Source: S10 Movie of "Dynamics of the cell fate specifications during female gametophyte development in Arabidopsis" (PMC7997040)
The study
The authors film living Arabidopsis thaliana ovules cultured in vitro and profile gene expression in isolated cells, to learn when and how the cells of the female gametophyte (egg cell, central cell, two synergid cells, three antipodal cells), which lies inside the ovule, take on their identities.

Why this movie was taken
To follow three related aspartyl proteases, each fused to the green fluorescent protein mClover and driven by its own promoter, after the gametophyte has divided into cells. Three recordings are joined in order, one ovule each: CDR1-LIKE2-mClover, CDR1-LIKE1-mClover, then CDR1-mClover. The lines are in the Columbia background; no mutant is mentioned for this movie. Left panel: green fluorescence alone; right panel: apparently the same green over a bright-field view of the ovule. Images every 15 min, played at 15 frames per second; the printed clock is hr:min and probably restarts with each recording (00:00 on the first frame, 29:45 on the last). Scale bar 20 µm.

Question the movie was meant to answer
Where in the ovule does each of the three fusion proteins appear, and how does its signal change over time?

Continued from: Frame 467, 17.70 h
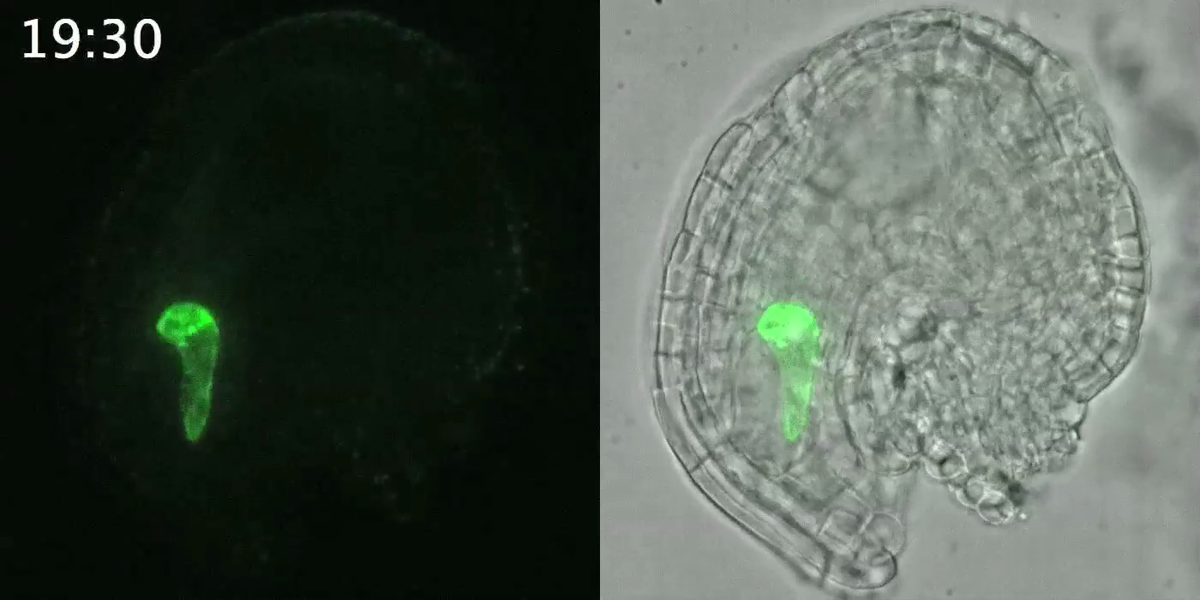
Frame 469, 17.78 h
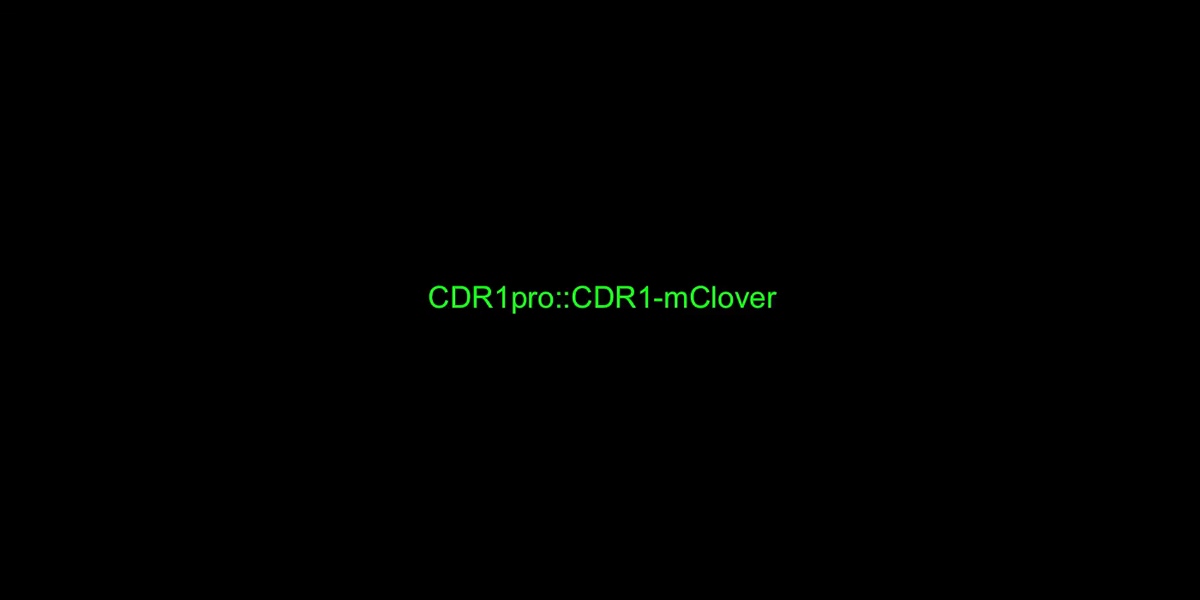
The second recording ends with the egg cell, as I read it, still polarised and more strongly labelled by CDR1-LIKE1-mClover than at any earlier time. The signal disappears now because the movie turns to a third line, not because the protein was lost. Over about 19.5 h the cell's signal rose roughly threefold, and about twofold after 08:00, when the whole cell was in view, so the protease probably went on accumulating. It stayed in one micropylar cell, with no clear signal in the central cell or neighbouring micropylar cells. CDR1-LIKE1 and CDR1-LIKE2 thus gave the same cell-specific pattern in separate ovules, so their promoters probably respond to a shared egg cell programme. Only the CDR1-LIKE2 recording began from a faint signal, so their order of onset remains unknown.

The next ovule carries CDR1-mClover under its own promoter. In other work, Arabidopsis CDR1 was found to be an extracellular aspartyl protease involved in disease resistance (PMC7412121). That makes secretion of its relatives plausible, but does not resolve whether their rim signal was cortical or extracellular. The question is whether CDR1 marks the same cell.

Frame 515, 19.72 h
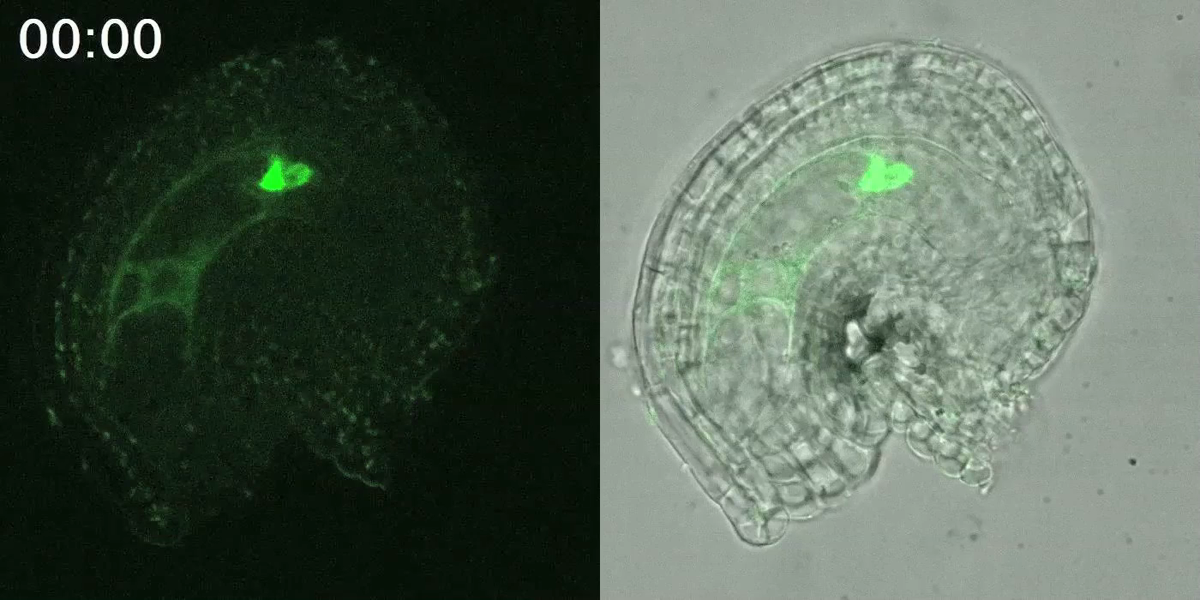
CDR1-mClover marks different cells from its two relatives: it is strongest at the chalazal end of the embryo sac, where the antipodals lie, and weaker in what appears to be the central cell. One small antipodal profile is filled with protein, while its neighbour shows a bright outline around a dimmer interior, possibly a nucleus or vacuole. More synthesis, slower turnover or simply denser cytoplasm could explain why they outshine the large, vacuolate central cell.

The weaker signal lines the central cell's broad dark lumen and thickens into a network at its micropylar end, which fits peripheral cytoplasm around a vacuole. The rounded dark spaces there may be nuclei or smaller vacuoles. Two arms continue around the egg apparatus, whose interior shows no clear signal. Autofluorescence may contribute to the sac outline, but less easily to the network.

Related proteases thus appear divided between gametophyte cell types, probably through different promoter control. Expression began before this recording, so its onset is not captured.

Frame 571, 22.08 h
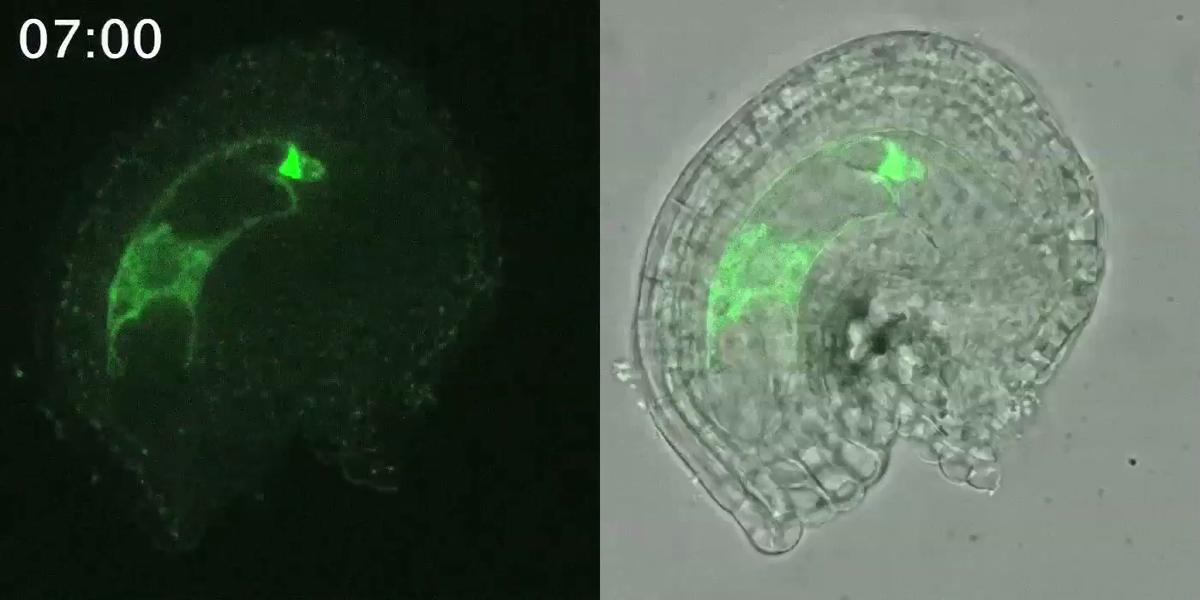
The central cell is building up CDR1-mClover. Its micropylar cytoplasm more than doubles in brightness from 00:00 to about 04:30, and thereafter changes more slowly. The antipodals show no matching gain. Both their bright profile and its ringed neighbour dim abruptly at 06:00, just when the central cell looks brightest, but the bright profile largely recovers by 07:00, so that dip is probably a focus shift; saturation could still hide changes in the brightest cell. Brighter imaging alone is therefore an unlikely explanation for the central cell's gain; sustained synthesis there fits better, and perhaps CDR1 accumulates there later than in antipodals.

The micropylar network also fills in, its open spaces giving way to dense, mottled cytoplasm by 03:30, probably as small vacuoles and strands rearrange, though focus may contribute. A dimmer round body, visible at 01:15 and again at 07:00, could be the central cell nucleus excluding the protease. A strand beside the antipodals, clear from 02:15 to 05:45, suggests that cytoplasm also remodels around the main vacuole, which stays dark. The egg apparatus remains unlabelled between the central cell's arms, supporting divided expression among these proteases.

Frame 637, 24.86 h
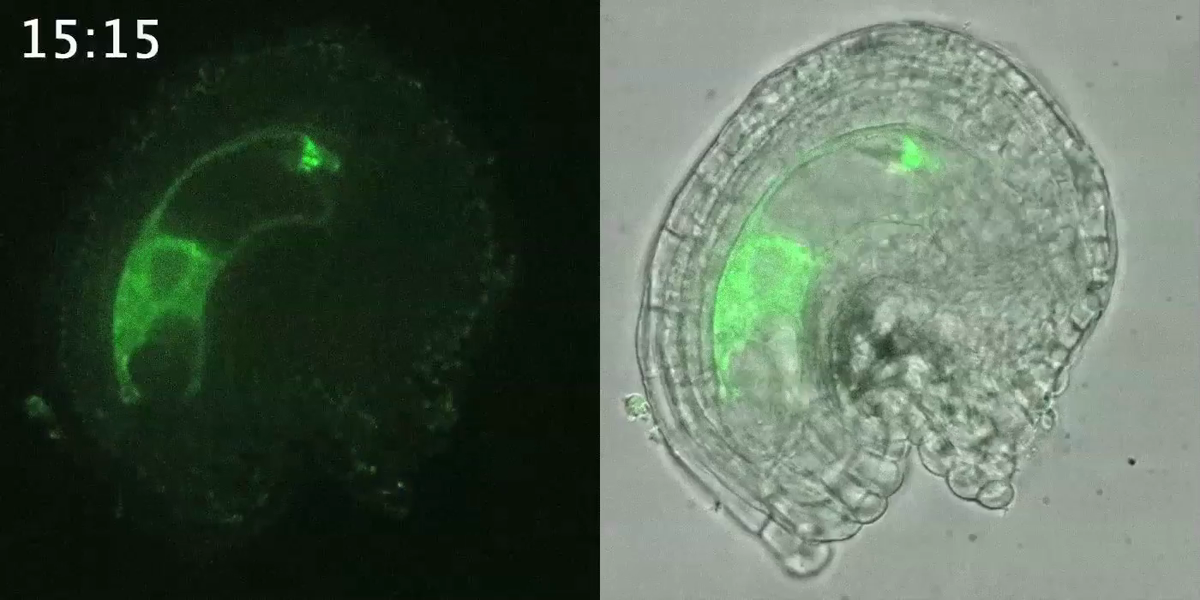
The central cell keeps accumulating CDR1-mClover, and from about 10:30 the antipodal signal declines, so the balance shifts toward the central cell. The central cell's micropylar cytoplasm brightens gradually and becomes denser and smoother by 15:15, which fits continued synthesis and small vacuoles giving way to cytoplasm. The antipodals hold their signal until about 10:30. The bright profile then shrinks and breaks into patches, most clearly by 15:15, and its neighbour, no longer a clear ring, fades. These cells may be winding down expression or beginning to degenerate, although their drift out of focus could contribute.

A single large, dim, round body now persists in the central cell from 08:15 onward, ringed by protein just chalazal to the egg apparatus. That strengthens the nucleus reading and suggests perinuclear ER or cytoplasm. It could be the fused polar nuclei, but fusion itself is not visible and a second nucleus could lie out of plane.

The main vacuole stays dark, as does the egg apparatus, so CDR1 remains excluded from the cells its relatives probably mark. The ovule also enlarges slightly.

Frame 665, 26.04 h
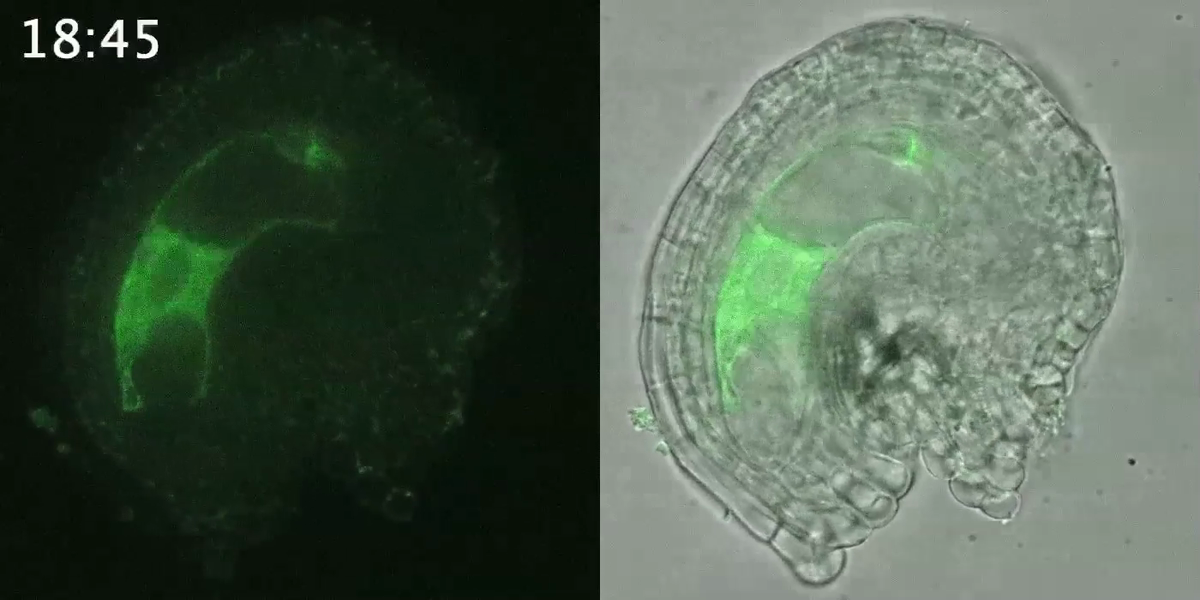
The central cell now seems to hold CDR1-mClover near a plateau while the antipodals keep losing it. The main antipodal profile narrows and dims steadily from 15:15 to 18:15, leaving a small bright core in a faint, tapering outline, whereas the central cell stays about equally bright. That mismatch argues against general bleaching and favours reduced antipodal synthesis, turnover or early degeneration, though drift of these small cells out of focus remains possible. The dimming of both cell types at 18:45 coincides with a hazier ovule, so it is probably optical.

The central cell also reshapes its cytoplasm. Its boundary with the main vacuole is rounded over the nucleus-like body until about 16:15; from 17:00 it slopes, with a wedge of cytoplasm drawn up along the outer sac wall, and that wedge briefly flattens again at 18:30. Back-and-forth movement fits cytoplasm flowing along the periphery, perhaps on actin cables, while the vacuole presses against it, better than a one-way change. The nucleus-like body stays beside the egg apparatus but looks more angular by 17:45, perhaps deformed by this movement. The egg apparatus remains without clear signal.

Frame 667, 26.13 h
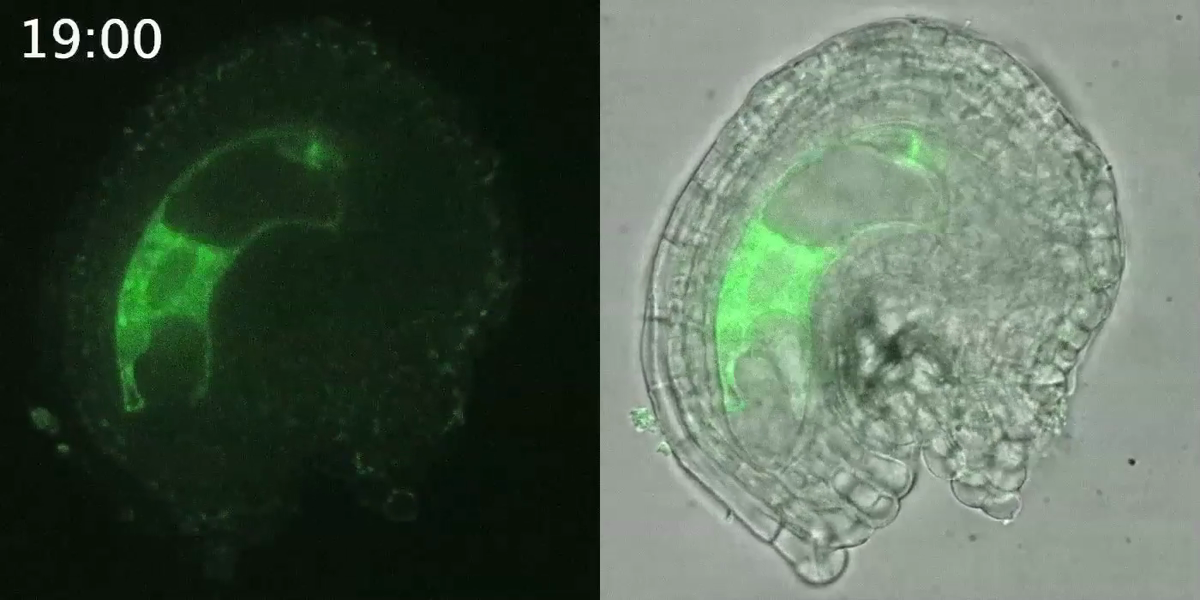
The central cell probably holds about the same amount of CDR1-mClover as before, since its brightness rebounds within 15 min as the ovule comes back into sharper view. That supports my reading of the 18:45 dimming as optical rather than protein loss. The antipodal core stays small and recovers only partly, which fits its longer decline, although one interval proves little.

The sharper section also shows the central cell's organisation better. The protease surrounds the dim, angular nucleus-like body more distinctly, and the cytoplasm still slopes up along the outer sac wall beside the vacuole. A thin labelled lining can now be followed farther around the vacuole's chalazal end, as expected if one continuous peripheral layer of cytoplasm encloses it, though sac-wall autofluorescence could add to this. Between the central cell's arms, the egg apparatus shows clearer internal boundaries but still no clear signal, so CDR1 remains excluded there.

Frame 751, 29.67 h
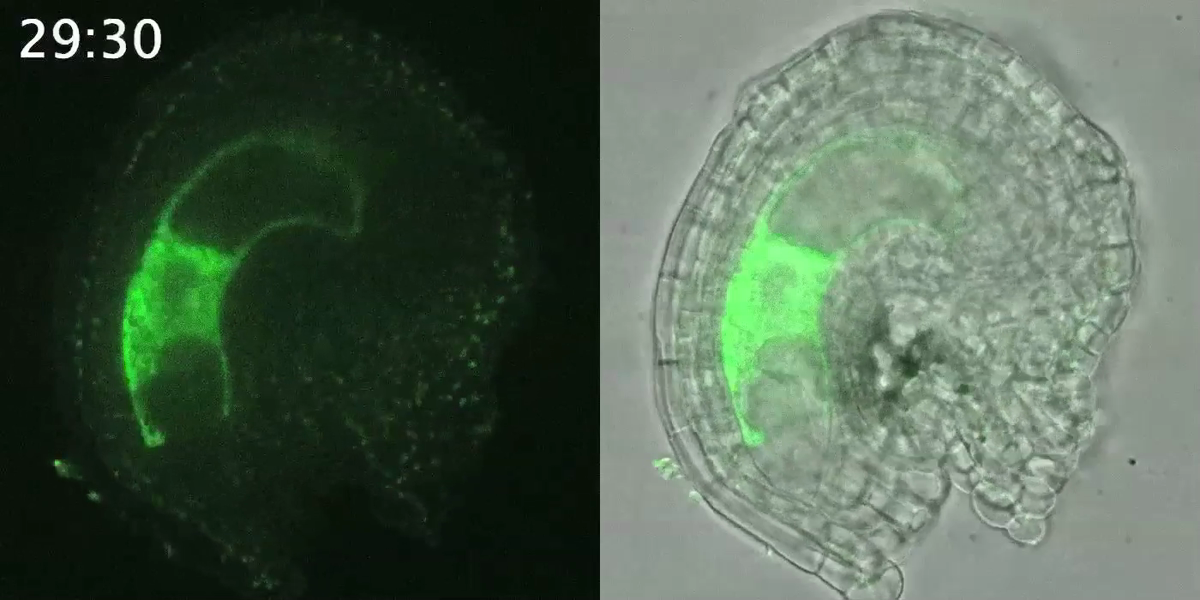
The central cell ends up holding more CDR1-mClover, while the antipodals lose their distinct signal, so the protein is now essentially confined to the central cell. The antipodal core blurs as it dims: it is a faint patch by 20:15, a diffuse streak by 24:15 and can no longer be picked out by 29:30. Reduced synthesis with turnover, or degeneration, could explain this, but the blurring makes drift out of focus a serious alternative. In a companion film of a general membrane marker, the antipodal cluster also shrinks and blurs as the sac grows in culture, so the loss may concern the cells rather than CDR1 alone. Other Arabidopsis work differs on whether antipodals degenerate soon after maturity or persist through fertilization (PMC5119737).

The central cell's micropylar cytoplasm stays level until about 22:00, brightens by roughly a quarter to a third by 25:30, dips around 28:30 and is about as bright again at 29:30. My plateau reading was therefore premature, although autofluorescent flecks in the outer tissues also become clearer, so part of the gain may be optical. A weak haze at the chalazal side of the egg apparatus strengthens with it and is probably out-of-focus central cell cytoplasm; the egg apparatus still shows no clear signal of its own.

The angular nucleus-like body looks rounder from about 25:00, with more labelled cytoplasm between it and the egg apparatus, suggesting relaxation or a small chalazal shift. The sac lengthens slightly, probably with ovule growth.

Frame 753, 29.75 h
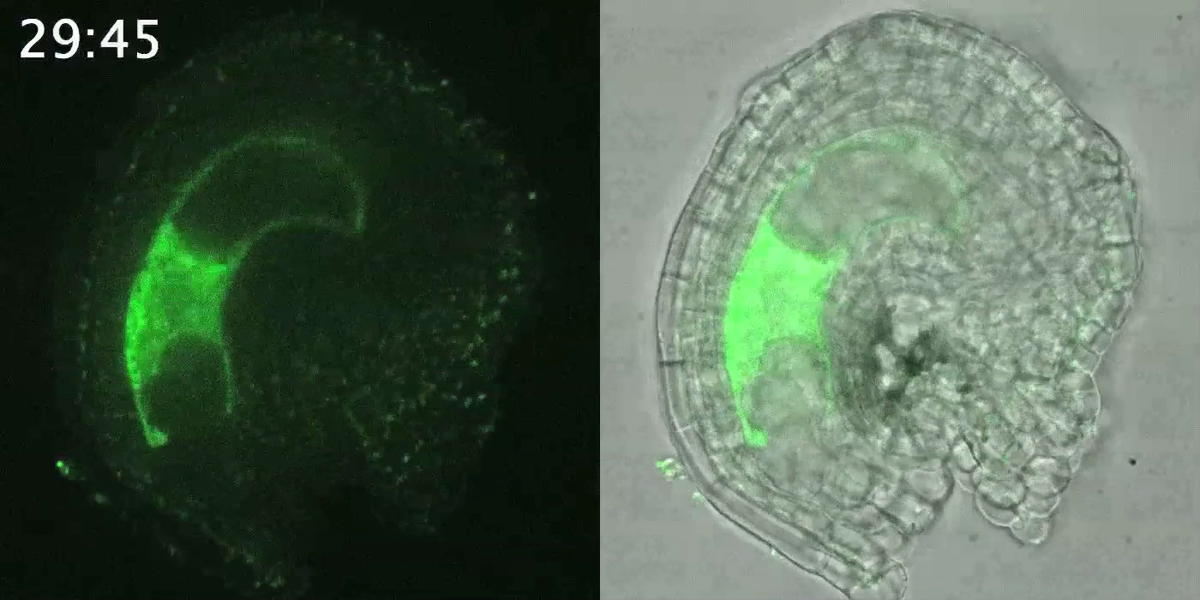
The third recording ends with CDR1-mClover still confined to the central cell at about the same level, and 15 min brings no clear biological change. The micropylar cytoplasm remains brightest along the outer sac wall and beside the vacuole. Its slightly more concave vacuolar face and less distinct nucleus-like body are within the usual fluctuation, probably from streaming or a small shift of the ovule. The antipodals have not regained a distinct signal, and the egg apparatus stays dark between the central cell's arms.

Across the three ovules, CDR1-LIKE2 and CDR1-LIKE1 each stayed in one micropylar cell, probably the egg, whereas CDR1 shifted from antipodals plus central cell to mainly central cell. Related proteases thus probably answer to different cell fate programmes, with CDR1's pattern being refined after cellularization. Whether promoter activity or protein turnover drives that refinement, and what the proteases do there, these recordings cannot show.

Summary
The female gametophyte's cells switch on different genes after being walled off from one another, and three related proteases show this in three ovules (times are each recording's printed clock). CDR1-LIKE2-mClover begins weakly in one micropylar cell, probably the egg, builds up several-fold to about 20:30, then stays nearly level until 27:15. Its protein gathers in chalazal cytoplasm around a nucleus-like body, with only a thin rim around the probable vacuole. CDR1-LIKE1-mClover marks a similarly polarised cell, already clearly labelled at 00:00. That cell also accumulates protein, roughly threefold by 19:30, while its cytoplasm rearranges; its chalazal cap bulges sideways from about 12:00.

CDR1-mClover starts brightest in the antipodal region and weaker in the central cell. The central cell more than doubles its signal by about 04:30, gains slowly to about 15:00, holds a plateau to about 22:00 and rises again to 25:30. The antipodal signal holds until about 10:30, then shrinks and is lost by 29:30. The central cell's cytoplasm also reshapes back and forth beside its vacuole. Sustained synthesis probably explains the gains; focus affects some changes.

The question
The movie answers where each fusion appears fairly clearly, and how it changes only partly. CDR1-LIKE2 stays in one micropylar cell, rising from faint (first recording, 00:00) to strong (20:30), then holding steady. CDR1-LIKE1 occupies a similar cell and is still increasing when its recording ends (19:30), with about a twofold gain after 08:00, when the whole cell was in view. CDR1 labels antipodals and central cell at first; the balance has shifted by 15:15, and only the central cell is distinctly labelled at 29:45.

The egg identity rests on position and polarity, without a second marker here, but companion films of the same study label a cell of this shape, with its nucleus in the chalazal cap, using an egg marker. With one ovule per line, no shared developmental clock and no onset captured for CDR1-LIKE1 or CDR1, their order cannot be established. Focus limits brightness comparisons.

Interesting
1. CDR1 disappears from antipodals after the central cell has gained it. Antipodals may switch the gene off, turn the protein over or degenerate. I am fairly sure the balance shifts, but not why. The antipodals blur as they fade, and a general membrane marker in a companion film fades there too, so cell loss or drift out of focus may explain it without any change specific to CDR1. Z-stacks of several ovules, with a nuclear transcriptional reporter and an antipodal marker, would separate these.

2. The two CDR1-LIKE proteins ring a nucleus-like body and outline the cell, as ER-held protein with some secretion would. I am moderately sure of the ring but unsure about secretion. ER and plasma membrane markers, plasmolysis, and a signal-peptide deletion would test it; an acid-tolerant tag would reveal vacuolar or apoplastic protein that mClover might miss.

3. The central cell's cytoplasm changes from a rounded face against the main vacuole (to about 16:15, third recording) to a slope with a wedge drawn up the outer sac wall (from 17:00), and the wedge then shrinks and returns, while the nucleus-like body becomes angular. Actin-driven flow or vacuolar pressure could do this. The reshaping is clear and reversible, but its cause is a guess. Actin, tonoplast and nuclear markers with latrunculin treatment would test it.

